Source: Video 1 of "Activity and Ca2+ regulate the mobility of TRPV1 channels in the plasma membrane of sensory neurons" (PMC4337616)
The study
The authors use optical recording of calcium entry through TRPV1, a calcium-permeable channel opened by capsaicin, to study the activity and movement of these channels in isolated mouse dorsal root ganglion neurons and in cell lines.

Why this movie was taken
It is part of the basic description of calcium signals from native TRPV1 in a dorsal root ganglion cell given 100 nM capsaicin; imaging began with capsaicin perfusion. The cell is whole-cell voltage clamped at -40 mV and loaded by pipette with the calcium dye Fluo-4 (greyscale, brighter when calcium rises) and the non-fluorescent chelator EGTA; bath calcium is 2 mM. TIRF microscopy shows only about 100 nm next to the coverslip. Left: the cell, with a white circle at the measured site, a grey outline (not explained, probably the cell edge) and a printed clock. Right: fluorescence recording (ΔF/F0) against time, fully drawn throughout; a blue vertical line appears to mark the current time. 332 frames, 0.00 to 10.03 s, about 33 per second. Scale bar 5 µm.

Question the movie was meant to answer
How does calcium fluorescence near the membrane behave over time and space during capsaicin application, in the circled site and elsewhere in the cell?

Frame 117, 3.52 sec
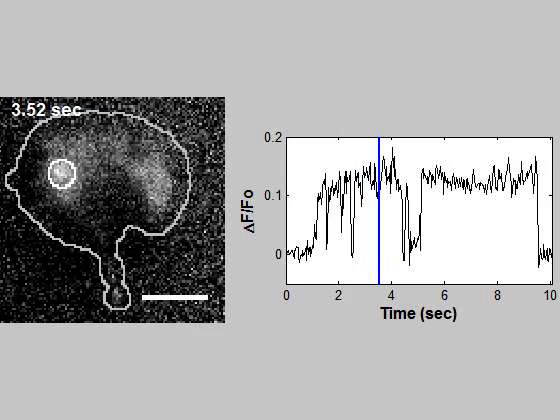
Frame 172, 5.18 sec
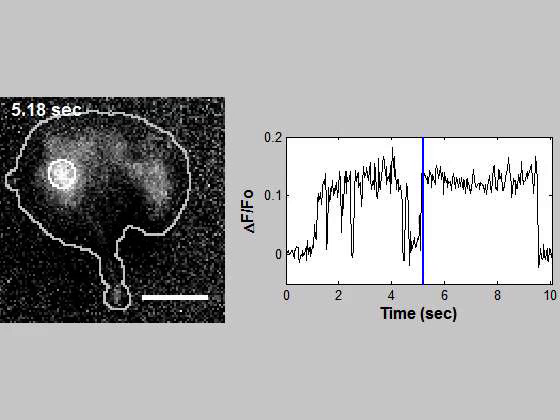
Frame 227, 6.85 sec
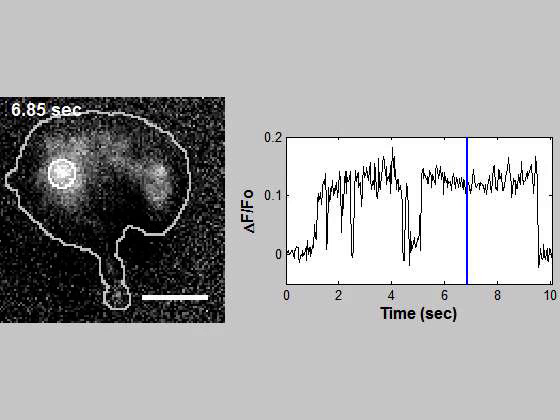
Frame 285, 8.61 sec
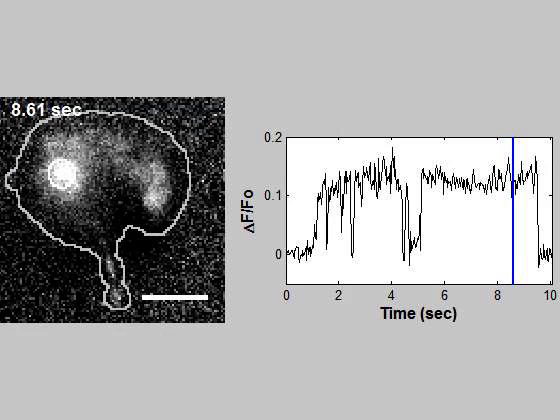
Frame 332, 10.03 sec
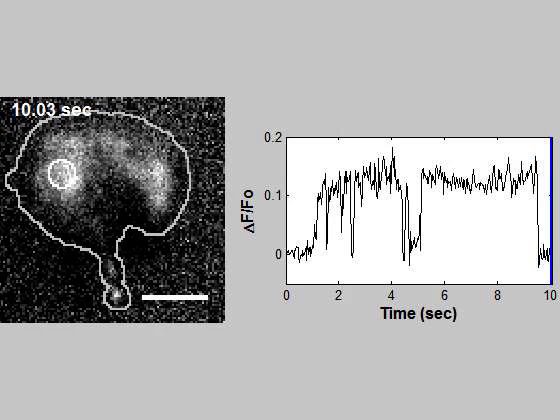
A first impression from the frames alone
Calcium appears at displaced positions next to the circled site, especially while that site is shut. Seen: during the closure before 5.1 s, a spot grows on the process-facing edge of the circle. After the 9.5 s closure, a bright spot flashes just outside the circle toward the far side, and at 9.73 s the part of the circle facing away from it stays dim. The notes also place extra light on that side near 8.4 s. Inference: these displaced positions could be a small cluster of separately gating TRPV1 channels. They could also be one channel that moves while closed and reopens elsewhere. Overlap of the core with a displaced source (one frame near 5.1 s, also 8.4 s, and the enlarged glow at 9.45 s) favours at least two channels. Caveat: a neighbour is much easier to see when the core is off, so the apparent hand-off may be a detection bias. A cluster would matter because the single-site trace could mix channels.

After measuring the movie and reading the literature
A second calcium source flickers beside the site
In one neuron, next to the calcium hot spot that the authors measured as a fixed on-off channel, extra light appears about 0.7 to 1.5 µm away in two of its five closures, and probably twice while the main spot is on, so at least two sources share the patch.

What cannot be tested here comes first: nothing labels the channels, only two long closures exist, and the core is partly saturated after 5 s. So identity, linkage and independence of the sources stay open.

Video 1 is the paper's worked example of a stationary TRPV1 sparklet: one circled site, one two-state trace. The first reader noticed light beside the circle while the site was shut. That light is real, in 2 of 5 closures at this one site.

When open, the circled source stays at one place to within about 0.1 µm. During frames 154-168 its fitted amplitude falls to near zero, while another source brightens about 0.65-0.9 µm away on the process-facing side, reaching the brightness of an open core. After the final closure a source flashes 1.2-1.5 µm to the right, and a few frames later light appears at the lower right. Three earlier closures show nothing there, so this is not an uneven footprint or spread from the core.

Did one channel move, or were two present? In frame 169 both positions are lit. With reference frames far enough away, the displaced spot is also found in 12 of the 21 frames after the core reopens, then goes; a second overlap occupies frames 276-279. Against this, the scan also crossed threshold on its negative side in 21 of 245 frames, the simple asymmetry is flat in frames 170-179, and total light cannot separate one source from two. I put two or more sources at 0.85. After 9.5 s the core never reopens, so escape of the core channel remains possible there.

'Especially while that site is shut' is weaker. My first test found displaced light in 22 of 35 late closed frames and 12 of 244 open ones, but it hid persistent overlap. The overlap claimed at 9.45 s was not confirmed.

'Cluster' is untested: nothing shows linkage or coupling. In Video 7 one immobile site gains two single-frame neighbours while open, but another, shut for 216 frames, shows almost none. Chance neighbours among many channels, some mobile, are the ordinary reading.

The paper reports mobile and immobile sparklets and argues for one channel per spot. In what I read it does not mention a neighbour here, yet the printed trace carries its light: a blip to about 0.07 near 5.03 s, above the 0.05 open threshold, when the core is off. The effect on open probability is a frame or two. The value is a caution: this single site is not alone.

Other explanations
1. One channel that shuts at the core, moves and reopens elsewhere. For: the neighbour's light in episode 1 is comparable with an open core (wide-field excess 12-50 against 29), and the core is off in most clear frames. Against: overlap in 169, 12 of 21 frames 170-190, and 276-279; a hop within one 30 ms exposure could explain 169 only; the core returns to within about 0.1 µm. Likely at 0.1 for the whole movie. For episode 2 alone, where the core never reopens, escape of the core channel cannot be excluded (about 0.25).

2. Calcium spreading from the core, or uneven membrane-to-glass distance. Against: the neighbour grows while the core is off, is absent in three earlier closures, and has different bearings. Likely at 0.03.

3. Stage or cell drift. Against: core position unchanged. Likely at 0.01.

4. A neurite or membrane fold under the cell. For: the displaced source is broader (sigma 0.7-0.9 against 0.4-0.5 µm) and the paper reports such processes in these neurons. It would still be a separate source. About 0.2 as the neighbour's location.

5. Closed-state preference as detection bias. Partly true; no dependence is established.

6. A TRPV1-independent calcium event; the paper describes brief, spiky ones in HEK cells. About 0.07, mainly for the brief episode 2 flashes.

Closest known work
Nearest: PMC4337616 (source, opened): same cells, mobile and immobile TRPV1 sparklets, one channel per spot. What is left as new: the published example site itself has at least one neighbour, whose light enters the plotted trace.

PMC8395219 (opened, passages): single-molecule tracking of labelled TRPV1 in HEK cells, with immobile, medium and fast states and immobilisation after capsaicin. Differs: no gating at a site, not neurons.

PMC6685976 (opened, passages): Piezo1 calcium flickers localised by Gaussian fit, with mobile channels; leaves open whether a flicker is one channel or a cluster. Differs: another channel, no core-neighbour pair.

PMC4360655 (opened, passages): CaV1.2 sparklet sites with multi-quantal, cooperative openings of clustered channels. Differs: here two sources are resolved in space and cooperativity is not shown.

PMC3974850 (abstract only): L-type sparklets in bladder smooth muscle.

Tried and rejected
The annular sector z-score with a 41-frame running median was too weak, because the median swallowed the 15-frame episode. The matched filter with nearest references overstated the closed-state preference for the same reason; it was replaced by distant references, which still gave many negative-side hits. Summed local light as a test of one against two channels was rejected as uninformative (frame 167 alone equals 169; light stays raised after 190). The 9.45 s glow as an overlap was not confirmed. The automatic scan on Video 7 mostly caught shifts of the sites themselves (up to about 0.5 µm), so only frames 52 and 425, visible by eye, are used. Not run: a test of independence of core and neighbour, and a formal one- against two-source model comparison on every frame; the movie has too few long closures and the core is saturated late.

